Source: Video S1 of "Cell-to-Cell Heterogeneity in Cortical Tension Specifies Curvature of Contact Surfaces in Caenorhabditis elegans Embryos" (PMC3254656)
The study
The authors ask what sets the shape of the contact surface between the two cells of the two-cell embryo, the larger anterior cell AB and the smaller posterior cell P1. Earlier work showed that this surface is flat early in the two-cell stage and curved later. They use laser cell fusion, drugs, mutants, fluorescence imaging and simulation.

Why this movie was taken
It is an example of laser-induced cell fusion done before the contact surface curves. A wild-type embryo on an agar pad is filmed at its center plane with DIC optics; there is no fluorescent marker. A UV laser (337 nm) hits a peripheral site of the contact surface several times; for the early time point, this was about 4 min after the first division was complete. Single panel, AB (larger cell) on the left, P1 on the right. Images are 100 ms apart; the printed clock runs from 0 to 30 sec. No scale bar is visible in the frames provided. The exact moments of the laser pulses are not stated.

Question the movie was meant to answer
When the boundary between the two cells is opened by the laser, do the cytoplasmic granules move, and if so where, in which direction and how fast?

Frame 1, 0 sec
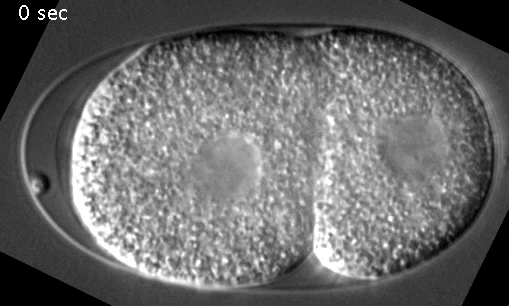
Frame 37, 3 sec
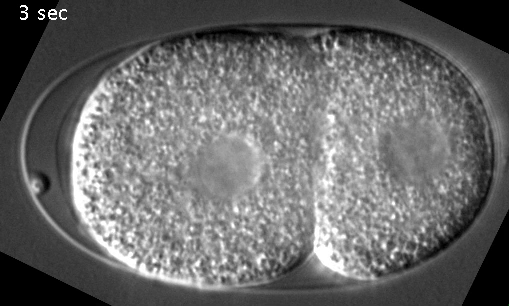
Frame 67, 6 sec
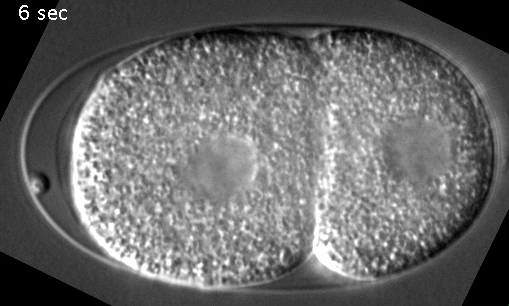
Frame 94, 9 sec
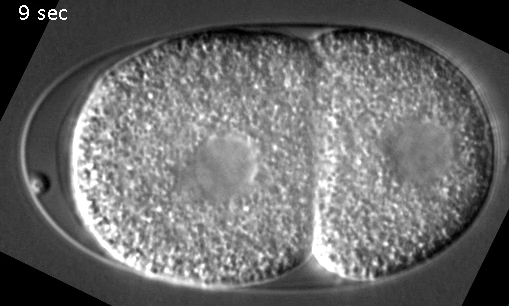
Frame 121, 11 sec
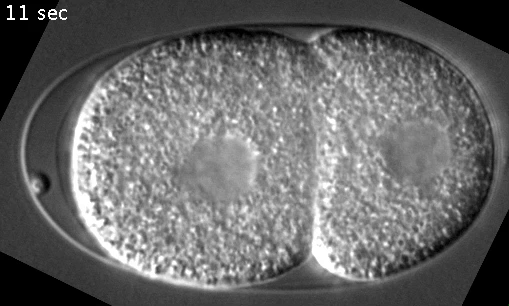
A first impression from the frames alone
Sustained AB-to-P1 stream while the contact is still nearly flat. Seen: granules at one end of the contact start moving from AB toward P1 at about 2 sec and continue to 30 sec. Earlier tracking gave about 0.13 to 0.2 µm/s, assuming a 50 µm eggshell. Inference: AB pressure exceeds P1 pressure before curvature is visible, so a flat contact does not prove equal pressure. Contact tension or stiffness could resist bending, or contraction of the wounded AB cortex could make the pressure.

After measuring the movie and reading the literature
Early AB-to-P1 flow: real, already reported
In one young worm embryo, opening the wall between the two cells with a laser was followed by a slow flow of granules from the front cell into the back cell for most of 30 seconds, which the authors already report for ten embryos; why it flows is not tested by the movie.

In a two-cell C. elegans embryo the front cell, AB, meets the back cell, P1, at a wall that is nearly flat early and later bulges into P1. The first reader saw granules stream from AB to P1 after the laser opened the wall early, and inferred higher pressure in AB despite a flat wall.

Some tests the cause needs cannot be run here: dye to prove opening, matched hole sizes, myosin inhibition, and an embryo without laser. So cause remains inference.

The stream is real in this one early embryo. The opening was compared with seven other columns of cytoplasm. Flow toward P1 stood above the 95% control level in 10 of 10 windows from frame 25 to 264 (about 2.4 to 26 s), and not before; no window showed significant reverse flow. It peaks at 0.33-0.37 µm/s at 4-7 s. Granules converge in AB, cross at one end of the wall and spread in P1. The eggshell does not drift. Two limits: only 2 of 13 windows exceed the largest control value, and the last seconds are within noise, so 'continues to 30 sec' is slightly too long. Late flow is narrow, with opposite motion in neighbouring rows.

Video S2, after curving, shows the same direction in 22 of 22 windows after onset, several times faster.

An existing pressure difference is the likeliest driver, about 75%. The wall shifts toward AB during the flow. I could not settle whether this wall is flat at the start: its upper half lies 11 px nearer P1, but the upper end is unclear, so it may be tilted instead of bowed. The paper's average at 4 min is already about 0.6 µm of bow, against 3.4 µm at peak, with flow of 0.6 and 2.4 µm/s in ten embryos each. Weak bow with weak flow is ordinary. AB has more cortical myosin than P1 from the start, and AFM finds P1 tension always lower. Wound contraction or the deepening cleft could contribute, mainly late.

The finding is in the source paper: text, Figure 2 with arrows, kymograph and speeds, and the Discussion's 'small pressure differences' when flat. Figure 8A draws equal pressures early, simplifying the paper's own Figures 1B, 2C and 4B. Nothing about the flow is new; what remains is a time course and a wall shift from one embryo.

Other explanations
1) Wound contraction of the AB cortex, or the deepening cleft, drives the flow: for, the cleft deepens during the flow and late motion near the notch follows the membrane; against, the fastest flow (frames 37-72) comes before most deepening; UV on the AB nucleus lowers rather than raises AB cortical myosin (Fig 5D), though that is another target and time. Not separable without myosin inhibition; about 15%.
2) A truly flat contact hiding pressure by bending stiffness: tension alone cannot balance pressure on a flat surface (established physics). For, no bow is proved in this embryo; against, the mean contact at 4 min is already bowed. About 6%.
3) Streaming without opening: against, aperture-like pattern and no flow before frame 13; not excluded without dye; about 3%.
4) Drift, focus, compression: against, shell drift at most 0.15 px and control columns; about 1%.

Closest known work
PMC3254656, the source paper (opened): same movie, flow, direction, stage and 'small pressure difference' reading. It cites an earlier report (its ref 9) of AB-to-P1 flow after laser fusion, not opened. PMC12236823 (opened, passages): AB tension above P1 tension in shell-free two-cell embryos, both rising about 2-fold in interphase; same asymmetry, no fusion flow in the passages read. Seen only as search results: PMC4966953, PMC3515590. Left as new: nothing about the flow; only my time course (peak at 4-7 s, then decline) and the contact's shift toward AB, both from one embryo.

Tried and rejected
Single-pair PIV was too noisy; averaged correlation recovered the obvious S2 flow as positive control. The first averaged run clipped S2 at 7 px/s, so lag was halved. My first control used fewer rows than the opening, which favoured the opening; the 7-column control replaced it and removed the claim of flow to 30 s. Edge detection gives outliers, and my first statement of a 1 µm initial bow is withdrawn as unproved. Several S2 contact shifts hit the ±12 px limit. An automatic cleft-depth measure was not clean enough to give numbers. Kymographs were used for direction only.

